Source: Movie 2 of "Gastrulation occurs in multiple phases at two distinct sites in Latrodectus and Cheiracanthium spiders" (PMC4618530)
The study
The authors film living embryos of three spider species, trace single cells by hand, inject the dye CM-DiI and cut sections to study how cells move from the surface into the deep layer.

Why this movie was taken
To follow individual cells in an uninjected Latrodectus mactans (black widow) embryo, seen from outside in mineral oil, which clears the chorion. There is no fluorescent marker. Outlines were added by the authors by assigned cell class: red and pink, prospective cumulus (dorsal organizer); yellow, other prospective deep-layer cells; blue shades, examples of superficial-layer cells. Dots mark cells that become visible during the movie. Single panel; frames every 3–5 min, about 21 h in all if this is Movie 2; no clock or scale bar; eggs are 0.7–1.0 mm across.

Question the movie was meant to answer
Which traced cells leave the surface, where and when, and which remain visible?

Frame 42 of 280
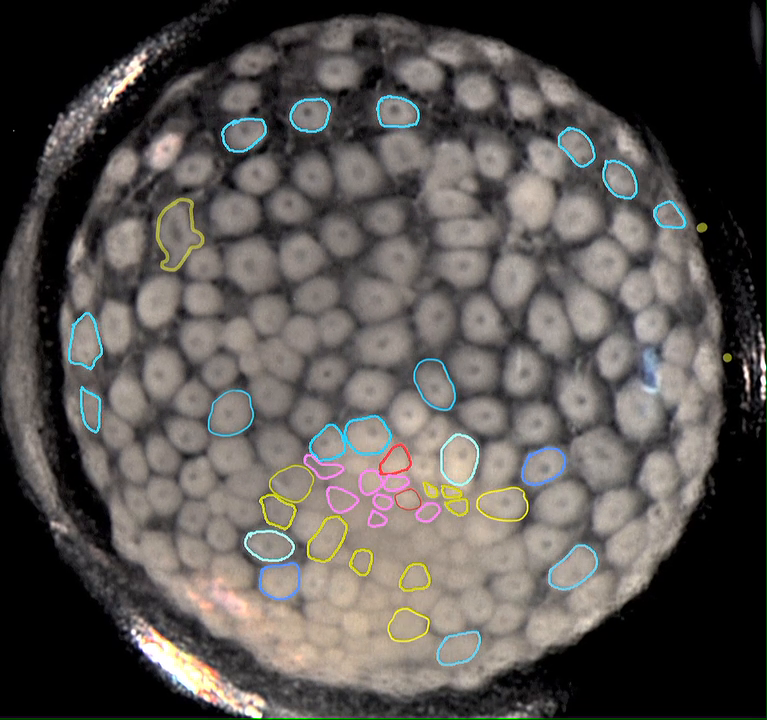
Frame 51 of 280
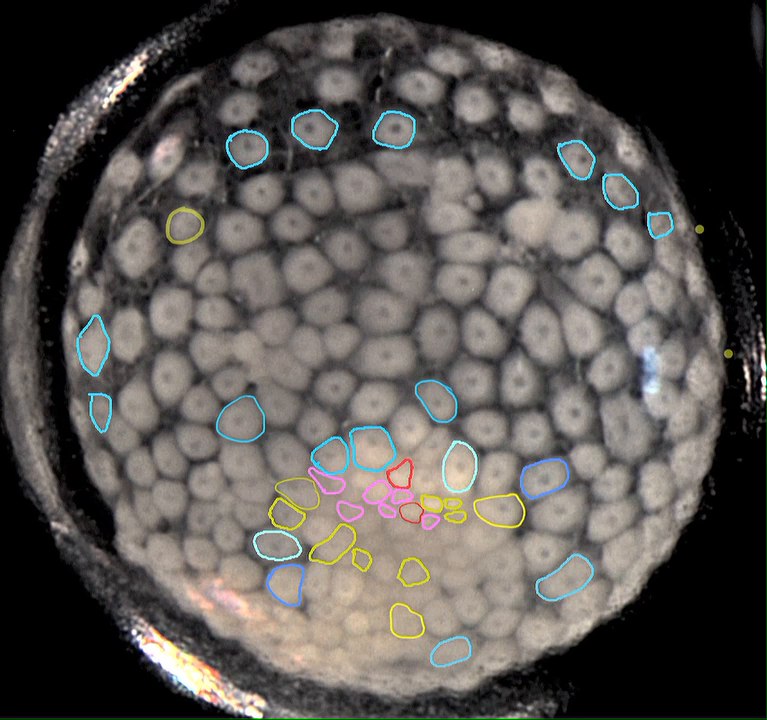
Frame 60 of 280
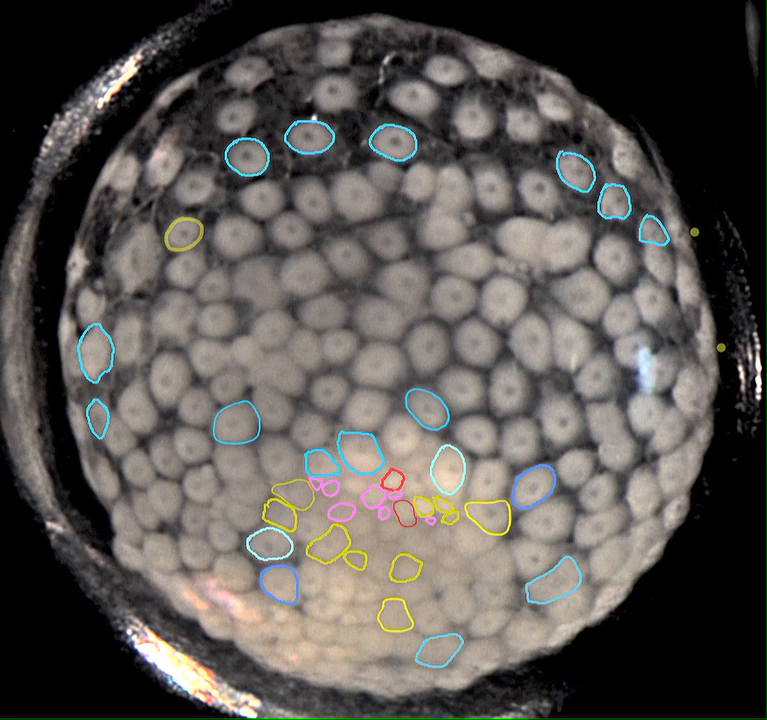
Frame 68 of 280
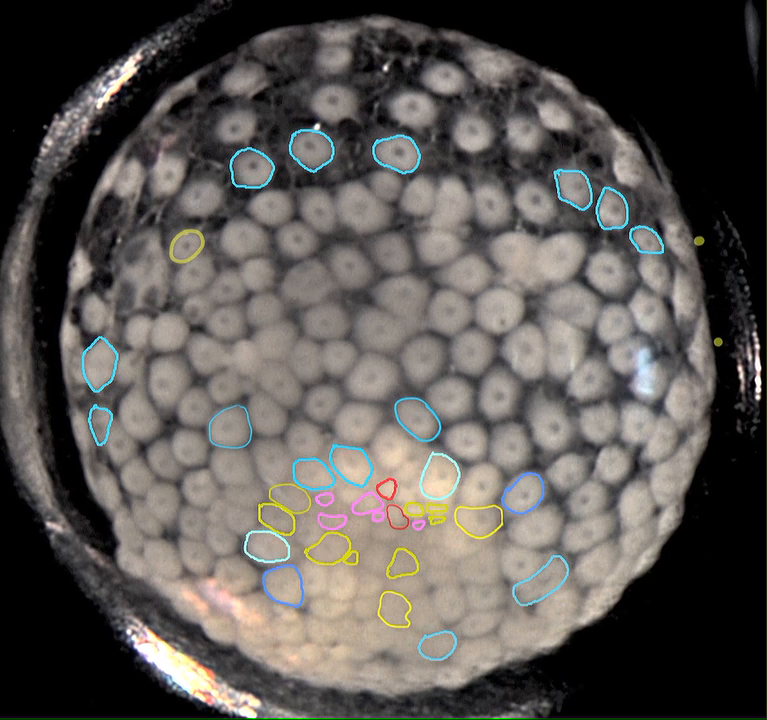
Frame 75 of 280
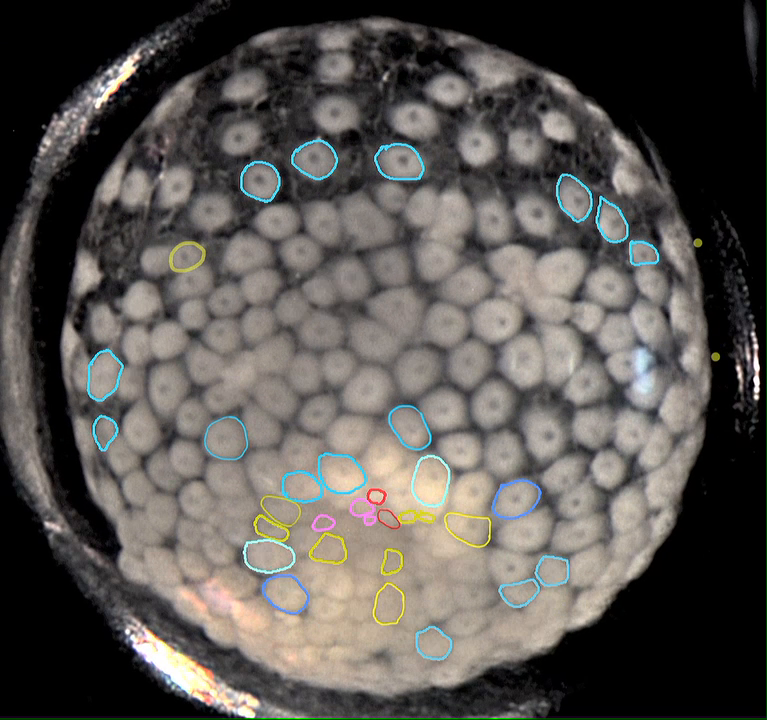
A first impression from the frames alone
A pale glow that moves with the tissue may show the hidden deep aggregate and its side. Seen: after the first three cumulus exits, the area around the pale-outlined superficial cell and its neighbours brightens (clear by about frame 40-48), spreads by about 88, and stays near the closure site to the end. It shifts with the traced cells, unlike the fixed pink glare near the shell. It lies mostly on the large-celled side, under cells that stay outside. Established: in related spiders the cumulus is visible as an opaque pale spot under the disc. Inference: the glow may be internalized cells accumulating asymmetrically under the advancing sheet. That would give an indirect view of what the summary says the movie cannot show, and suggests the aggregate has not visibly set off toward the rim by frame 280.

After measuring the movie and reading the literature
Pale patch marks entry site, not moving organizer
In one black widow spider embryo a pale patch brightens where cells dive inside and stays there, while the hidden organizer cells leave in another direction, as the authors' own figures already show.

What could not be tested comes first: no section, depth signal or changed lamp angle exists for this embryo, so the cause of the glow is inferred.

Spider gastrulation begins when prospective cumulus cells, the dorsal organizer, leave the surface at a central blastopore. The first reader saw a pale glow beside that site and proposed that it shows the hidden cells, which have not set off by the last frame.

The glow is real in this one embryo. Its excess over the disc median goes from 53.5 grey levels (frames 1-20) to 64.9 (36-50) and 78.2 (81-100), ending at 63.7. It moves about 68 px and keeps beside the exiting cells, so glare or exposure alone cannot explain it. Of four superficial cells followed, the pale-outlined one brightens strongly on approach (145 to 219), two brighten by about 20 beyond the disc, and one does not. The glow strengthens as cumulus cells leave (r=-0.95), but two slow trends would give that; ten-frame changes give only -0.17.

The claim that the aggregate has not left fails. An area of faded cell borders moves from (326,496) at frame 81 to (259,391) at frame 261, within about 15-40 px of the authors' cumulus outline at four of four times compared. My search box was chosen after seeing that figure, so the authors' tracing carries the weight. The glow stays behind.

Fig S2 marks a bright patch in L. mactans as blastopore, then primitive plate, apart from a fainter cumulus. Sections show cells below the blastopore and later a layered plate. Thickened tissue at the entry site is therefore my best explanation, at about 60%.

Several measurements go against it. At six of six cumulus positions brightness is 139-152 and borders vanish; at the glow it is 192-213, warmer, with borders visible. Brightness steps from cell to cell, and a weaker glow exists at frame 1. A groove lip tilted toward the warm lamp, or taller surface cells, could do this (about 35%); the paper describes a groove. In C. mildei an opaque patch also grows (ratio 1.63 to 2.39), but mostly before frame 17, with over half the red/pink pixels still visible. L. mactans embryo 1 is hidden by a highlight, so no second Latrodectus movie confirms the rise.

Related accounts exist for Cupiennius and Parasteatoda. The finding is ordinary and in the source paper; only the curves are new. The glow's side should not be read as proof of where deep cells lie.

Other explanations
1. Groove lip tilted toward the warm lower-left lamp, or taller pale surface cells there. For: paper describes a groove and slight depression; glow grows warmer; borders stay visible; sharp steps between cells; glow already weakly present at frame 1; in Fig S2 the bright lip also lies in an obliquely lit embryo. Against: only indirect, from the diffuse opaque C. mildei patch. Never tested by moving the lamp. About 35% as main cause; likely contributor otherwise.
2. Whole cumulus still resting under the glow. For: timing with cumulus exits. Against: Fig 3 and the faded-border area both leave up-left. About 3%. A few cumulus cells left behind are not excluded.
3. Fixed glare, exposure or processing. For: the authors adjusted contrast; glare value drifts 215 to 228 to 217; disc median rises by about 20. Against: excess over the disc rises by about 25 and the spot moves about 68 px. About 2%.

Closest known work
PMC4618530 (opened; source, nearest): bright patch at the blastopore labelled BP/PP, cumulus separate and leaving. Left as new: only the brightness and border-contrast measurements.
PMC3141654 (opened, passages): Cupiennius salei; blastopore region thickens and bulges, cumulus separates from the rest of the primary thickening, multilayered side looks more opaque. Other species, no such curve.
PMC5574703 (opened, passages): Parasteatoda; ingressed cells under an indentation appear as a visible spot, the primary thickening, linked to the cumulus.
PMC4982120 (opened, passages): Parasteatoda; primary thickening as a pore-like indentation with cone-shaped cells.
PMC7128004 (not opened; abstract only): tarantula cumulus formation and migration.

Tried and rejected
Fixed glare or exposure alone (rejected). Whole cumulus at rest under the glow (rejected by Fig 3, supported by the faded-border measure). Stepwise coupling to exits (not supported: r=-0.17). Glow carried by one superficial cell (not supported: the pale cell starts about 50 px away and brightens on approach). L. mactans embryo 1 brightness (uninformative). One blue cell could not be tracked. Small bright clumps near the old site in other3 were seen by eye only and not pursued.

